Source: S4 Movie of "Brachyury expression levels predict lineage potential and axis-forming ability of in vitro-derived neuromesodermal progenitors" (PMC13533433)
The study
The authors made a mouse embryonic stem cell line (STR-KI) carrying fluorescent reporters for Sox2 (mCherry) and Tbxt/Brachyury (GFP). They use it to study progenitors that can form both spinal cord and mesoderm, in culture and in gastruloids, which are stem cell aggregates used as a model of body axis elongation.

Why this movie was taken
It is one example from a live imaging experiment comparing gastruloids given DMSO (control), a WNT inhibitor or a NOTCH inhibitor. About 330 cells were aggregated, given a 24 h pulse of the WNT activator CHIR99021 from 48 h, and at 96 h embedded in 10% Matrigel with the drug. This gastruloid received the WNT signalling inhibitor IWP-2 (2.5 µM). Only the transmitted light (bright field) channel is shown, so no reporter is visible; the matching fluorescence is a separate movie. Single panel, 20× objective. Gastruloids were imaged every hour for 24 h after embedding; the file has 24 frames, with no clock or scale bar visible in the frames supplied. Original pixels were 0.89 µm, but the movie may have been rescaled.

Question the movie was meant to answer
How do the shape and length of a gastruloid behave over a day when WNT signalling is inhibited?

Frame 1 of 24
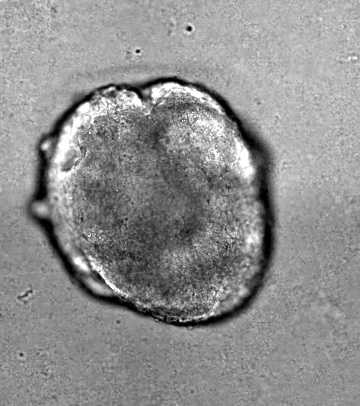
A gastruloid builds a body axis from stem cells alone. CHIR99021 blocks GSK3 and stabilises β-catenin, and in gastruloids generally the pulse drives cells toward primitive-streak-like fates; Tbxt then becomes concentrated at one end, the future posterior. Neuromesodermal progenitors there, typically co-expressing Sox2 and Tbxt, supply both spinal cord and paraxial mesoderm, while cell rearrangement, movement and proliferation extend the tissue. CHIR was withdrawn at 72 h, so the posterior should now depend on WNT ligands made by its own cells. IWP-2 blocks Porcupine, the enzyme that lipidates these ligands for secretion, so the experiment asks whether elongation continues without newly secreted WNT.

At about 96 h, around the start of treatment, this gastruloid is still a compact, slightly oval mass with no protruding tail. Its cells cohere behind a mostly smooth margin, and the tissue is too thick to resolve individual cells inside. A cleft indents one end between two rounded lobes, perhaps from uneven growth or incomplete rounding of the aggregate. Bright field alone cannot orient the axis, but in the paired reporter movie both lobes are bright for Sox2 and Tbxt while the opposite end has clearly less Tbxt, so the cleft end is probably the posterior. A few small round bodies on one flank are probably loosely attached or shed cells. This shape is the baseline, too early to show a drug effect.

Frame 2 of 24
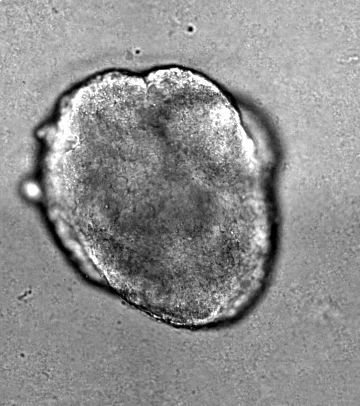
The gastruloid is smoothing its surface while expanding quickly: over about an hour its projected area grows by roughly 10% and its axis through the cleft by about 7%. The two lobes at the cleft end advance about twice as far as the opposite end and their notch becomes much shallower, leaving a short seam where they meet. Cells across the cleft are probably adhering, with cadherin contacts and tissue surface tension drawing the lobes together. This favours incomplete rounding as the cleft's origin, although a change in tilt or focal plane could also make it look shallower.

On the flank beside one lobe, a pale, smooth swelling now extends beyond the sharply focused tissue edge. It may be tissue bulging at another depth or a thin cell layer lifted by fluid; bright field cannot separate these. Width also increases and no narrow tail appears, so this is not clear axial elongation; settling or flattening after embedding could add to the apparent growth. IWP-2 blocks new WNT secretion, but ligand already released and existing β-catenin could still sustain signalling, so these early changes cannot be assigned to the drug.

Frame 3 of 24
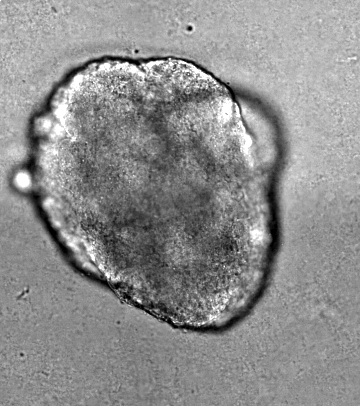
The gastruloid is enlarging in several directions while its surface rounds up, rather than extending along a single axis. Over about an hour, the cleft end and the adjacent flank move outward while the opposite end stays nearly in place. Length and width each increase by roughly 5%, so the proportions barely change. Proliferation probably contributes, but growth this fast may also require tissue flattening, fluid uptake or a change in tilt or focus.

The cleft is now a slight dimple, its inner seam shorter, which supports continued joining of the lobes. A small knob on the flank has broadened into the outline, consistent with surface tension smoothing loosely packed tissue. The bright round body beside it moves outward with the margin, suggesting that it is still attached. The pale swelling on the other flank persists, slightly larger, so it was not a one-frame focus artefact, though its nature remains unclear. No tail has emerged, and without a control an IWP-2 effect cannot be inferred.

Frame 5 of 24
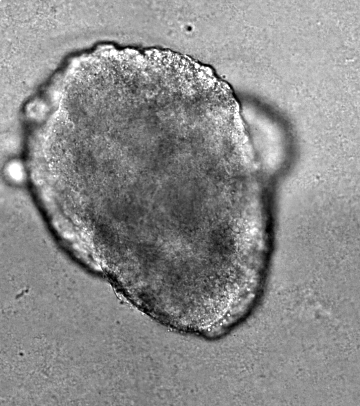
The gastruloid is beginning to grow unevenly: over about two hours it lengthens by roughly 7% along the axis through the cleft, while the half opposite the cleft narrows slightly and tapers. About three quarters of that gain comes from advance of the cleft end, the Sox2- and Tbxt-bright end in the paired reporter movie, so the early extension is led by the probable posterior. Proliferation alone would tend to widen the tissue too, so cells may be rearranging along this axis, though slow rotation, tilt or a shift of the whole body could contribute. No distinct tail has formed, and WNT signalling may persist from before the block.

The cleft is now only a small nick and its inner seam has faded, consistent with the lobes joining, but it has not fully closed. The surface there becomes scalloped by small rounded bulges. Surface cells may be rounding for division, loosening their contacts or preparing to shed; bright field cannot tell. The pale flank swelling becomes a more distinct dome with a notch at its base, favouring a real local outgrowth or fluid-filled blister. The small knob on the other flank remains a distinct rounded body, so my earlier reading that it was merging into the outline was premature.

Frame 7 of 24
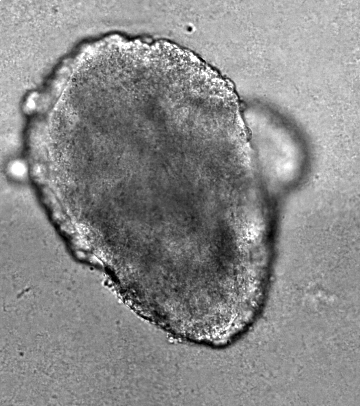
The gastruloid keeps lengthening slowly, by about 6% over two hours, while its main body hardly widens. Both ends advance by similar amounts, so growth is not confined to a single posterior tip. Proliferation combined with cell rearrangement would explain this, though tilt remains possible. The tapered half does not narrow further, but a sharper shoulder and notch mark its border with the broader half on one flank. The two regions may differ in tension or growth, but there is still no tail.

The flank dome grows faster than the body, reaching about a quarter further out as its base widens. Its interior now looks mottled, which slightly favours cellular tissue over a clear fluid blister, although it is out of focus. Its sideways direction shows that outgrowth is not following one axis.

Small round bodies collect outside the notch and near the tapered end, probably shed or dying cells, while the opposite flank's knob protrudes more. None of this identifies a WNT-dependent response without the control.

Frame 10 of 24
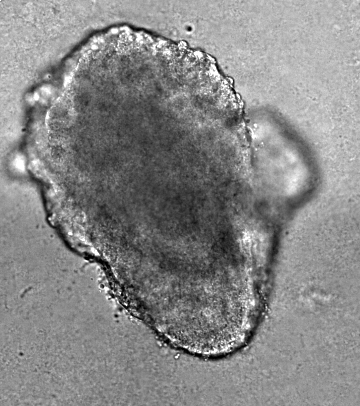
The gastruloid is still elongating, but more slowly: its long axis gains only about 4–5% over three hours while the broad half hardly widens. The end that led the early extension, around the former cleft, now barely advances, and most of the gain is at the opposite, tapered half. That half is separating into a blunt, rounded lobe as the notch on its flank deepens and a sharp inner margin appears along its other side. Cells there may be moving and rearranging into the lobe under differing tissue tension, although part of that margin could be tissue coming into focus. The lobe is unlikely to be a posterior tail tip: in the paired reporter movie it is poor in Tbxt, while the broad half stays bright for Tbxt and Sox2.

The flank dome extends a little further, becomes more angular and shifts its base toward the tapered lobe. Its persistent mottling further favours cellular tissue, but no reporter signal follows its outline in the paired movie, either because its cells lack both markers or because it lies outside the imaged plane.

Small round bodies now line both sides of the tapered lobe, suggesting continued shedding or death, while rounded surface cells bulge more around the former cleft end. The stalling Tbxt-rich end could reflect WNT depletion, but normal slowing or out-of-plane growth would look similar.

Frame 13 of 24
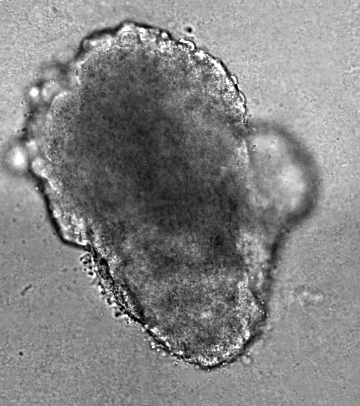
The gastruloid is still elongating weakly, now entirely at its tapered end: the long axis gains only about 1–2% over three hours, while the former cleft end does not advance. The lobe's rounded tip becomes more pointed, consistent with cells rearranging into it rather than the whole mass expanding, though tilt remains possible. The lobe remains poor in Tbxt in the paired reporter movie, so this is probably reshaping of more anterior tissue, not outgrowth of the progenitor zone. WNT-independent movements could sustain it, while the Tbxt-rich end has stalled.

The flank dome stops reaching outward, rounds off its corner and shifts slightly toward the tapered lobe.

On the shoulder beside the former cleft end, the once fairly continuous margin breaks into rounded bulges with indentations between them; in the paired movie these bulges are clusters bright for Sox2 and Tbxt. Surface cells or clusters there may be loosening their contacts or contracting, although some bulges are out of focus. Small bodies persist along the notched flank, consistent with shedding or death, but not attributable to IWP-2 from this gastruloid alone.

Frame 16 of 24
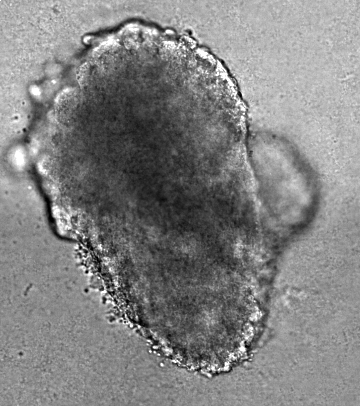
The gastruloid is still elongating weakly, with about 2% added to its long axis over three hours, all at the tapered end. The notch shifts slightly toward the former cleft end, so more tissue now belongs to the lobe, consistent with cells rearranging into it. The pointed tip has become blunt again, so its sharpening was transient.

The lobe's surface is also changing: its smooth, sharp rim becomes granular and uneven, and the band of small round bodies along the notched flank thickens. Cells there are probably rounding, detaching or dying, although a focus shift could exaggerate the texture. WNT loss need not be the cause: in the DMSO example the Tbxt-poor body also roughens and sheds by this time, while its Tbxt-rich tail stays smooth.

The flank dome reaches no further outward while its base keeps shifting toward the lobe. A sharper body edge crosses its base, suggesting that the dome joins the body at a different depth.

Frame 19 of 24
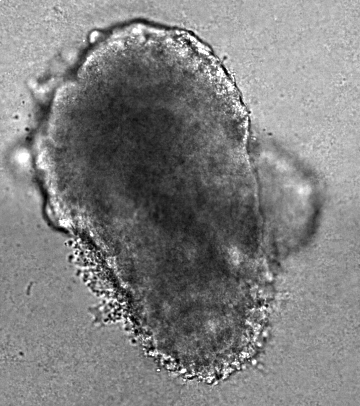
The gastruloid is barely elongating now, while its two halves increasingly differ in surface cohesion. Its long axis gains only about 1–2% over three hours, at the lobe tip, and loose surface cells could account for much of that. The former cleft end, still the Tbxt-rich end in the paired reporter movie, has stayed put since about 9 h. A progenitor zone deprived of WNT could stall like this, but this one gastruloid cannot show that it is the cause.

The lobe surface keeps loosening: small round bodies on the notched flank build up steadily into a thick, ragged pile, and the granular layer extends around the tip and up the other side. From about 16–17 h the first slender, tapering processes reach out of the pile into the matrix and change shape between frames, so some of these cells are alive and probably migrating after an epithelial-to-mesenchymal transition, though many bodies look small enough to be apoptotic fragments. The steady build-up makes focus alone an unlikely explanation.

Around the former cleft end, by contrast, some bulges flatten into a smoother rim, as if cells there regained contacts or tension, although one shoulder stays uneven. The flank dome extends little further and blurs, giving no sign of becoming an axis.

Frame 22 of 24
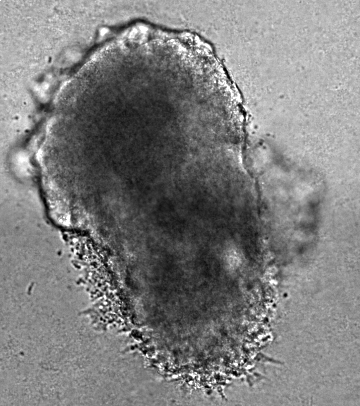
The gastruloid has almost stopped elongating, and cells at the lobe surface are spreading into the Matrigel on more sides. The granular layer around the tip and the flank facing the dome thickens, and over the last two hours fine, tapering spikes like those already on the notched flank develop from it, longest in the current frame. They look like protrusions of living cells gripping matrix, probably mesenchymal cells loosened by an epithelial-to-mesenchymal transition, although the round bodies on the notched flank may include dying cells. The long axis gains only about 2%, mostly through this loose fringe, so outward dispersal is adding more than a cohesive tail. The spreading is probably not a response to WNT loss: similar spikes grow from the Tbxt-poor tissue of the DMSO example, several hours earlier, and from the gastruloid given the NOTCH inhibitor.

Around the former cleft end the rim bulges again, so its smoothing was temporary. The dome gains no reach, but its edge becomes patchy, suggesting that its surface is loosening or leaving focus.

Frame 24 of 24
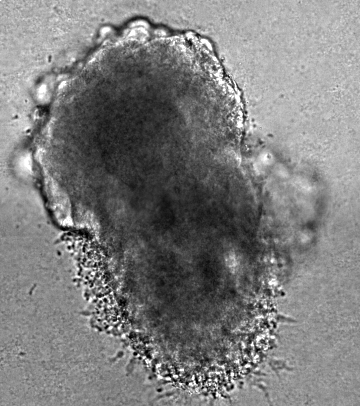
The gastruloid ends the day with almost no axial growth, while cells keep invading the matrix around its tapered lobe. Over two hours the long axis gains only about 2–3%, mostly in the loose fringe. Spikes now project from both flanks as well as near the tip; some change position or branch within an hour, and a few slender bodies lie just beyond the margin on the notched flank. This turnover supports living cells probing Matrigel, probably mesenchymal, though the round bodies may include dying cells.

Around the former cleft end, surface cells bulge further but send out no spikes, so the regional difference persists. It matches the paired reporter movie, where this end still carries Tbxt and the spiky lobe has little. The dome gains no reach, and rounded bodies appear along its edge, perhaps partly through focus.

Overall, the gastruloid lengthened by roughly 45–50%, or about 40% without the loose fringe, mostly in the first nine hours. It leaves a blunt, Tbxt-poor lobe at one end and a rounded, Tbxt-positive end that never grew into a tail. The DMSO example extends a smooth Tbxt- and Sox2-bright tail and keeps lengthening well after 9 h. That contrast fits early extension on residual signal followed by a stalled progenitor zone, but it compares single gastruloids.

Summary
In gastruloids, posterior progenitors, proliferation and cell rearrangement extend a body axis, normally supported by WNT ligands that the cells secrete. IWP-2 blocks that secretion but not β-catenin already active. This gastruloid began as a nearly round mass with a cleft at one end (frame 1). The paired reporter movie shows that end bright for Sox2 and Tbxt, so it is probably the posterior. By about 4 h (frame 5) the cleft was a small nick, the opposite half tapered and a dome had emerged on a flank. Elongation was fastest during the first 9 h, led at first by the cleft end, which then stopped advancing (frame 10). The tapered half became a blunt, Tbxt-poor lobe and made the small later gains. From about 15 h its surface turned granular, and small bodies had piled up there by 18 h (frame 19). Thin, tapering spikes appeared from about 16–17 h and spread by 23 h (frame 24), suggesting living, probably mesenchymal cells entering Matrigel, perhaps mixed with dying cells. The former cleft end stayed coherent, with surface bulges that came and went. No slender tail formed.

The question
This movie answers partly. Between frames 1 and 24 the gastruloid lengthened by about 45–50% including the loose fringe, or roughly 40% without it, while the broad half hardly widened. About 70% of the total gain came by frame 10; frames 19–24 added little, mostly fringe. The DMSO example is similar at first, gaining roughly 40% by frame 10, but reaches about 85% by frame 24, with a smooth Sox2- and Tbxt-bright tail. Under IWP-2 the Tbxt-rich end instead stalls as a rounded cap. This fits early extension on residual signalling or WNT-independent movements, then failure of tail outgrowth when new WNT is blocked. In other gastruloids, WNT signalling is required for elongation (PMC5702072). Still, this is one gastruloid per condition, starting shapes differ, and tilt could alter the apparent lengths.

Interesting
1. Shedding and spikes are confined to the lobe, starting sharply at the notch (frames 10, 19, 24), and the lobe is the Tbxt-poor part. The DMSO and NOTCH-inhibited examples also grow spikes, in DMSO from Tbxt-poor tissue, so invasion is probably a regional property of more differentiated tissue, not an effect of WNT loss. The regional difference is clear; the cell identities are a guess. Staining for Tbx6, cadherins and cleaved caspase-3 would separate invasion from death.

2. Tbxt persists at the former cleft end although no tail grows, and in the paired movie Sox2 fades more than Tbxt there, remaining brightest in a rim of surface cells. The block may stall progenitors or push them toward mesoderm without removing Tbxt, but bleaching and slow reporter turnover could contribute. Antibody staining for Sox2, Tbxt and Tbx6 at several times would test this.

3. The dome grows early, stalls by about 9–12 h and shifts toward the lobe (frames 5–24). I am confident of the stall, but slow rotation may explain part of the shift. No reporter signal follows it in the paired movie, which argues against a second posterior axis unless it lies outside the imaged plane. The DMSO example has a similar out-of-focus flank bulge, so the dome need not be a drug effect. Three-dimensional imaging with sparse nuclear labels would test this.

